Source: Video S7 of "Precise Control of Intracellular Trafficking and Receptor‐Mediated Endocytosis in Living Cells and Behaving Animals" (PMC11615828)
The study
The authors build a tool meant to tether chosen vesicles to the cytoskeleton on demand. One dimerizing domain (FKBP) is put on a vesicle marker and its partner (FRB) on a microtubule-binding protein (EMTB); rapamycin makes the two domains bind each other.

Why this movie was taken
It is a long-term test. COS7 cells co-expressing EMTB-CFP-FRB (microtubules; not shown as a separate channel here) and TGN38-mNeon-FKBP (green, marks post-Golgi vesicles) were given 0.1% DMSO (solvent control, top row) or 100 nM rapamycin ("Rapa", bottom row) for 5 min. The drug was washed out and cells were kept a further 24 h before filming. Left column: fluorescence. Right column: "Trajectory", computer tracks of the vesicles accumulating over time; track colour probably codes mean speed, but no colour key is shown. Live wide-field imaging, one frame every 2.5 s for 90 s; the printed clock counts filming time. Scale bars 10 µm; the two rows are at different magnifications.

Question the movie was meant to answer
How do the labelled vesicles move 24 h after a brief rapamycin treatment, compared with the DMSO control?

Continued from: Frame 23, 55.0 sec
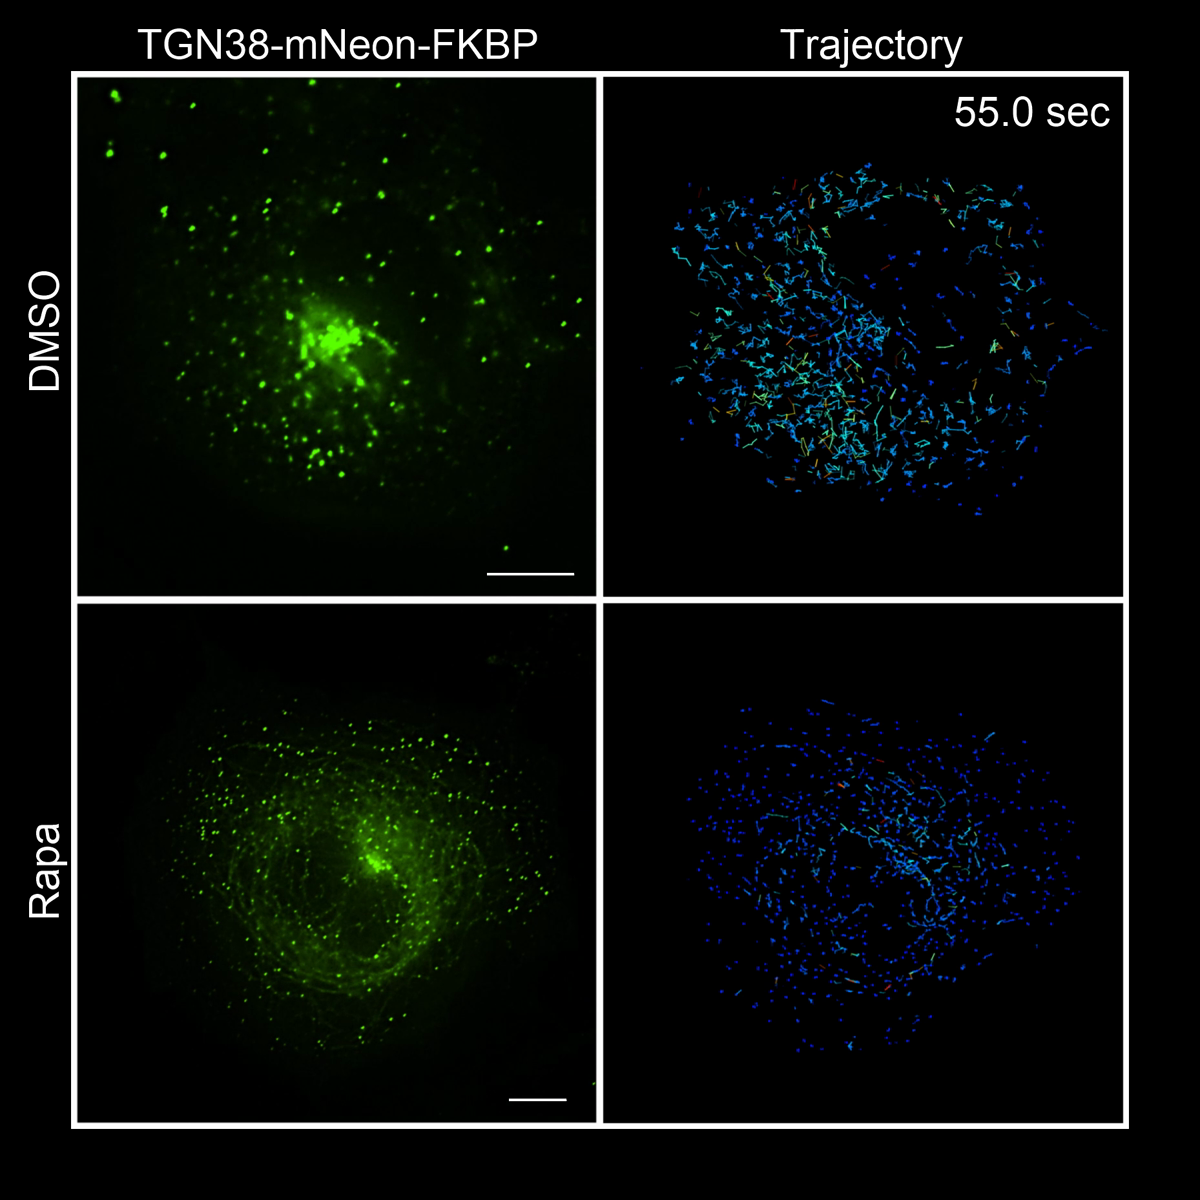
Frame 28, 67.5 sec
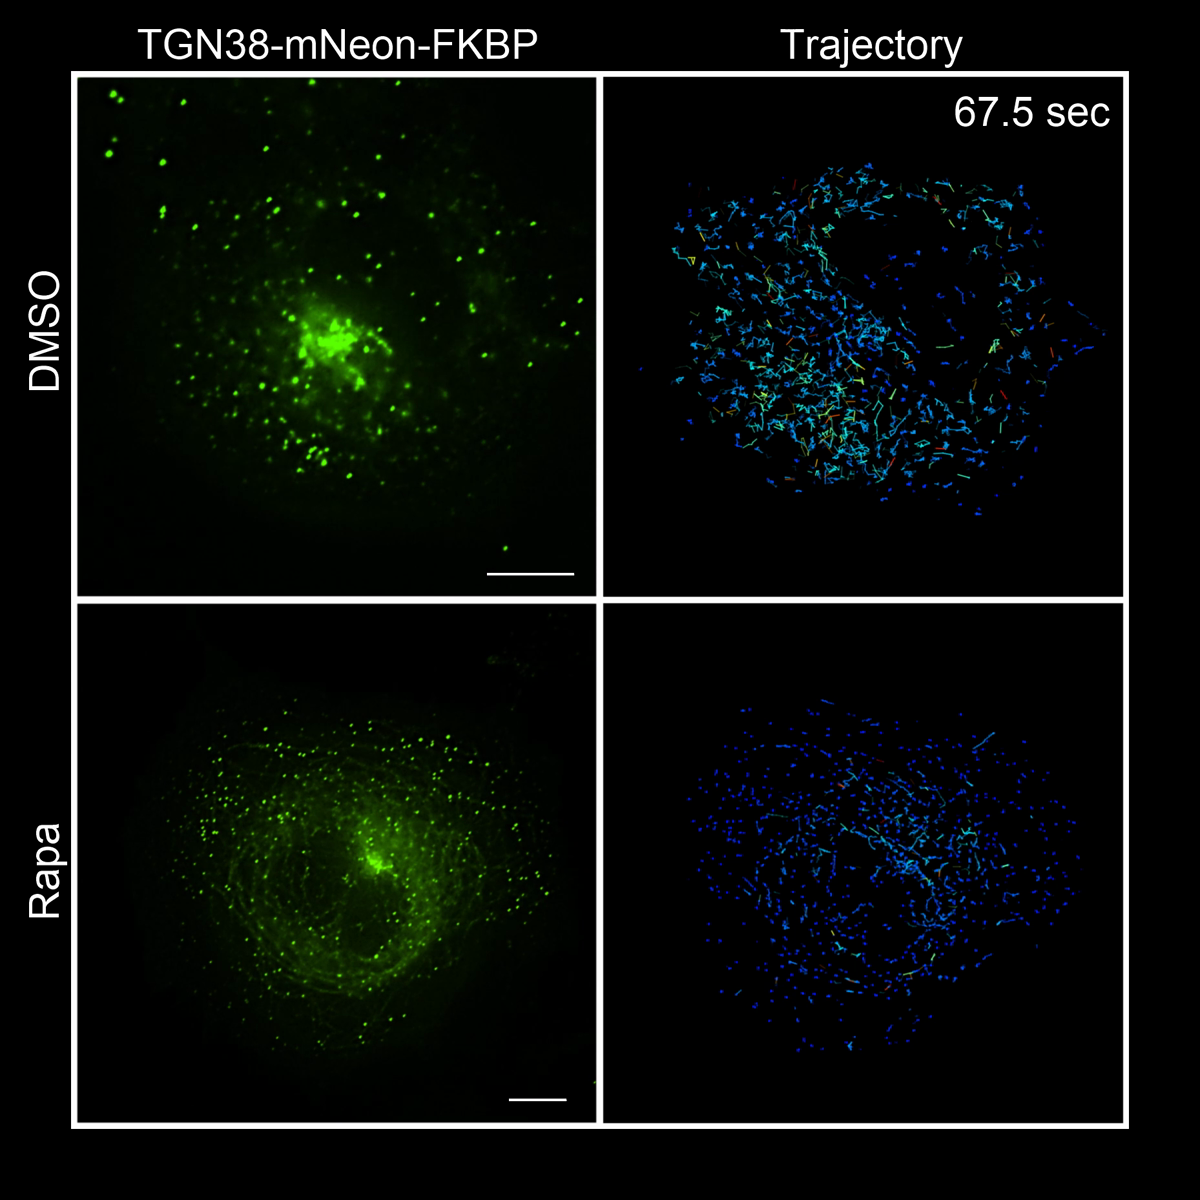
One carrier near the margin of the rapamycin cell has kept going inward, so it has probably escaped restraint and is not just wobbling: it has covered about 4 µm since it turned at about 50 s. That stepwise but directed path fits dynein-type transport toward the centre, if the microtubule's plus end lies outward, better than a swaying microtubule, though a sliding one could also carry it. It remains an exception. About two thirds of the outer carriers are still at their starting places after 67.5 s, against about a quarter in the control, as a durable FKBP-FRB bridge would predict. New movement again collects around the Golgi, and a few longer tracks lie along the edge of the dark nuclear area, supporting the idea that microtubules there remain usable by carriers that are not held.

In the DMSO cell, carriers between the Golgi and the nearby edge have rearranged again, and several new fast runs appear, including on the far side of the nucleus, so motor transport is not confined to the Golgi region. A bright carrier emerges at the Golgi edge at about 55-57.5 s, moves about 1 µm out under the arched extension, and has begun to turn back by 67.5 s. It may have budded from the Golgi or entered focus there. The extension itself stays about 4 µm long, so its beads need not mean that it is shedding carriers.

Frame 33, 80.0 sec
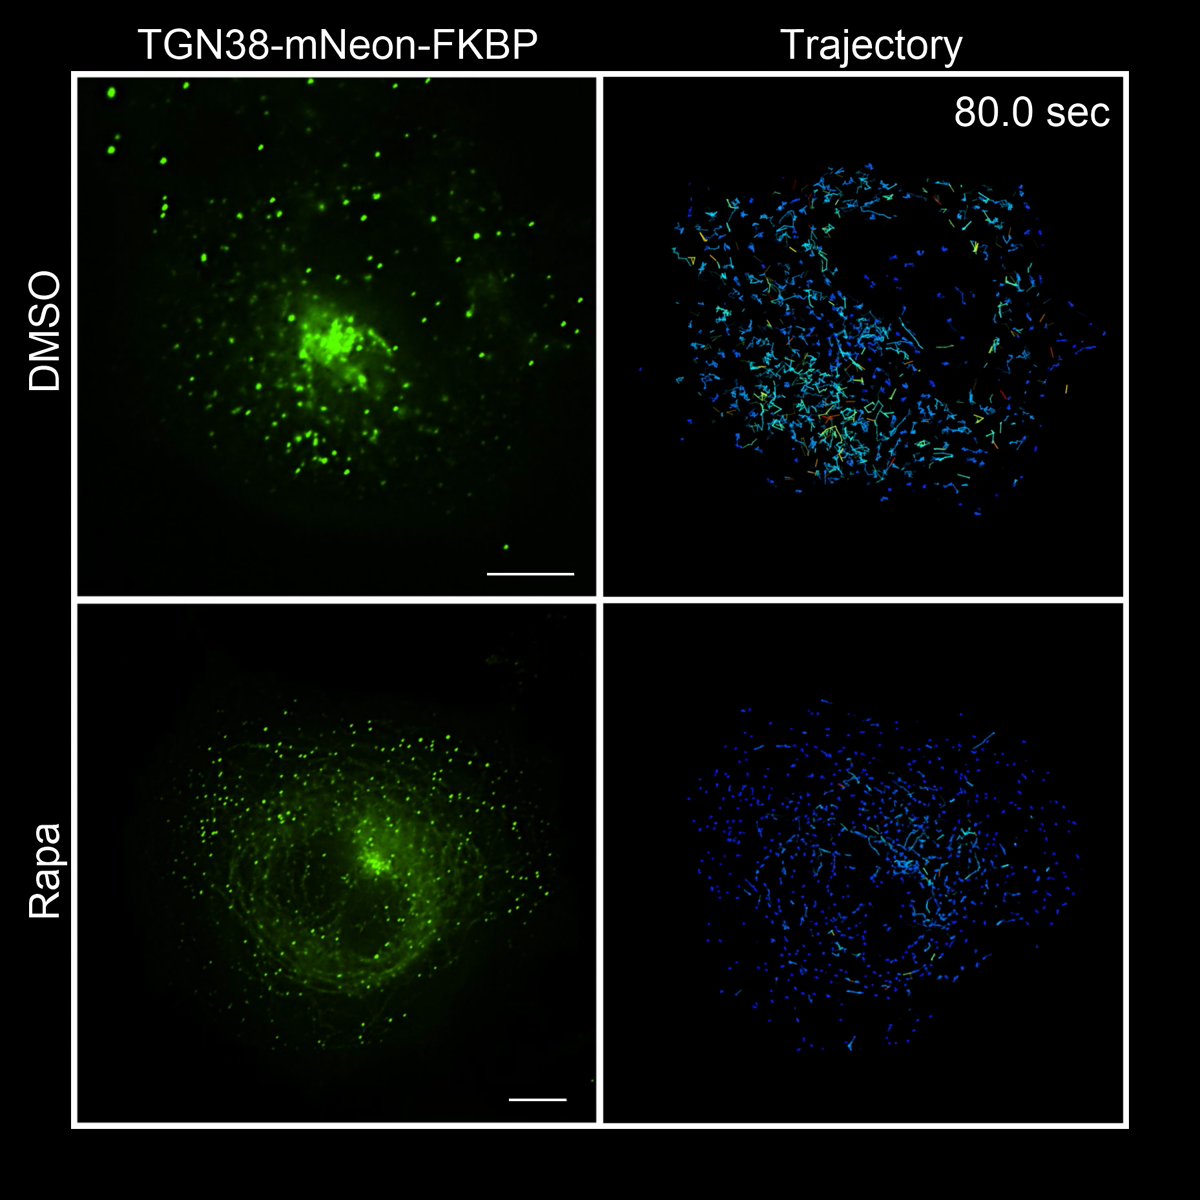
The escaped carrier near the rapamycin-cell margin keeps running although its track stops. It passes a dimmer carrier that stays put and by about 77.5 s has gone roughly 2 µm farther inward, where it halts beside two other carriers; the tracker probably lost it when the spots overlapped. Its average of about 0.24 µm/s over 25 s, stops included, suits interrupted motor transport and shows that motors still work at this edge. About two thirds of the outer carriers nevertheless remain at their starting places at 80 s, and movement is otherwise mostly around the Golgi.

Such lasting restraint need not mean that the original bridges survived 24 h. Rapamycin has been reported to leave FKBP with a half-life of about 17.5 h [PMC2845799], so simple decay would leave roughly two fifths of the original complexes, and released or retained drug could also link newly made TGN38 to EMTB.

In the DMSO cell, carriers between the Golgi and the nearby edge rearrange again, and new fast runs appear beyond the nucleus and near the opposite margin. A small carrier that had been parked beside the arched Golgi extension runs about 3 µm along it to its tip, so the extension probably lies along a microtubule. The bright carrier beneath it has returned to the Golgi edge.

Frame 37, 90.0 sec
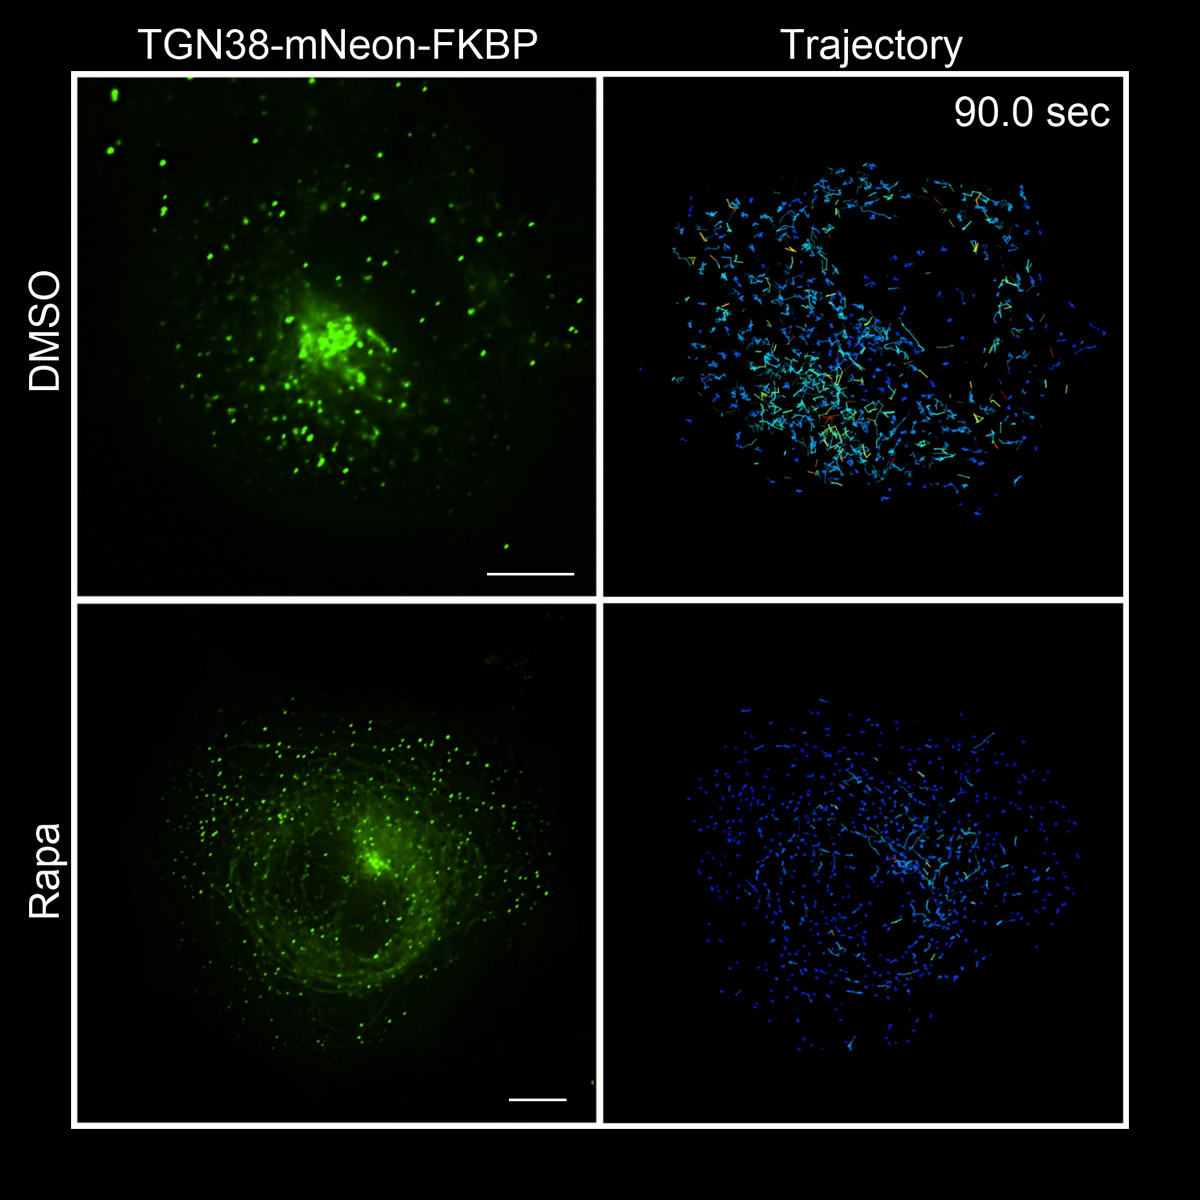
The rapamycin cell ends the 90 s with about two thirds of its outer carriers still at their starting places, against about a quarter in the control, so the brief dose continues to restrain peripheral TGN38 traffic a day later. Most of the filaments around them keep their courses. The escaped carrier stays beside the two it had reached, then by 87.5 s a carrier from that group, probably the same one, has moved about 1 µm farther to another parked spot, which fits a paused motor cargo more than permanent recapture. Around the Golgi, short tracks continue to appear and one fast step is recorded, so central restraint remains incomplete, although a mislink could make such a step.

In the DMSO cell, the cluster between the Golgi and the nearby edge loosens and rearranges within 10 s, and new fast runs appear there and beyond the nucleus. The arched Golgi extension keeps nearly its full length of about 4 µm, so its changing beads reflect uneven marker or focus and not lasting fragmentation. The small carrier that ran along it now sits near its tip.

A durable link to stable microtubules best explains the contrast, but one cell per condition cannot separate surviving bridges from retained rapamycin.

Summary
TGN38 cycles between the trans-Golgi network, plasma membrane and endosomes, in carriers that motors normally haul along microtubules. Rapamycin should clamp FKBP on those carriers to FRB on EMTB, giving motors a static link to pull against.

The DMSO cell kept trafficking throughout. By 17.5 s its carriers had drawn many kinked tracks, mostly under 1.5 µm, as expected of short runs with pauses and reversals. From 42.5 to 90 s, carriers between the Golgi and the nearby edge kept rearranging while the Golgi and its arched extension stayed in place; between 65 and 80 s one carrier ran about 3 µm along that extension.

In the rapamycin cell, most outer carriers left only point-like tracks by 17.5 s, and about two thirds were still at their starting places at 90 s, against about a quarter in the control. Curved, microtubule-like filaments persisted around the cell centre. Restraint was incomplete: short tracks accumulated near the Golgi, and one marginal carrier slid about 1 µm outward, sat still, then from about 50 s ran some 6 µm inward before stopping beside other carriers. A lasting link to stable microtubules best explains this, but the bridge itself is inferred.

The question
Twenty-four hours after a 5 min rapamycin dose, most peripheral TGN38 carriers hardly move, whereas many DMSO-control carriers make short, irregular runs. The frames at 17.5, 42.5, 67.5 and 90 s show this: rapamycin-cell outer tracks stay points while control carriers draw kinked tracks and are replaced by others. Measured in micrometres, the typical carrier moves about three times more slowly in the rapamycin cell (about 0.03 against 0.09 µm/s), a difference too large for magnification alone. Central carriers in the rapamycin cell still move, and some control carriers stay still.

The movie answers clearly for these two cells, but only partly in general. It has one cell per condition, no pre-treatment or early post-washout view, and no speed key. It cannot distinguish surviving bridges, plausible given a reported half-life of about 17.5 h for rapamycin on FKBP [PMC2845799], from retained rapamycin. The authors' acute controls argue against a general effect of the drug, since carriers without FKBP keep moving under rapamycin, but this movie has no such control at 24 h.

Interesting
1. The rapamycin cell's carriers move more near the Golgi than at the periphery. The control shows a gradient in the same direction, but the slowing relative to it is mild next to the Golgi and strongest beyond about 10 µm. New TGN38 may lack bridges, or central microtubules may carry less EMTB; crowding may also cause mislinks. I am moderately confident in the pattern, less in the cause. Pulse-chase labelling of old and new HaloTag-TGN38, with faster imaging, would test it.

2. Marker-bearing filaments curve around the rapamycin cell's centre, and most keep their courses for 90 s. They may be long-lived microtubules stabilised by EMTB and carrying linked TGN38. Bleed-through is unlikely, because the DMSO cell and other drug-free cells with the same EMTB construct show none. Cells with EMTB-CFP-FRB alone would settle it; acetylated-tubulin staining and nocodazole resistance would test stability.

3. The rapamycin cell has a smaller juxtanuclear pool and many scattered carriers from the first frame. Tethering may block TGN38's return to the Golgi. Confidence is low, since expression and cell shape vary. Anti-TGN38 antibody uptake, a separate Golgi marker and an FKBP-free TGN38 control, across many cells, would test it.

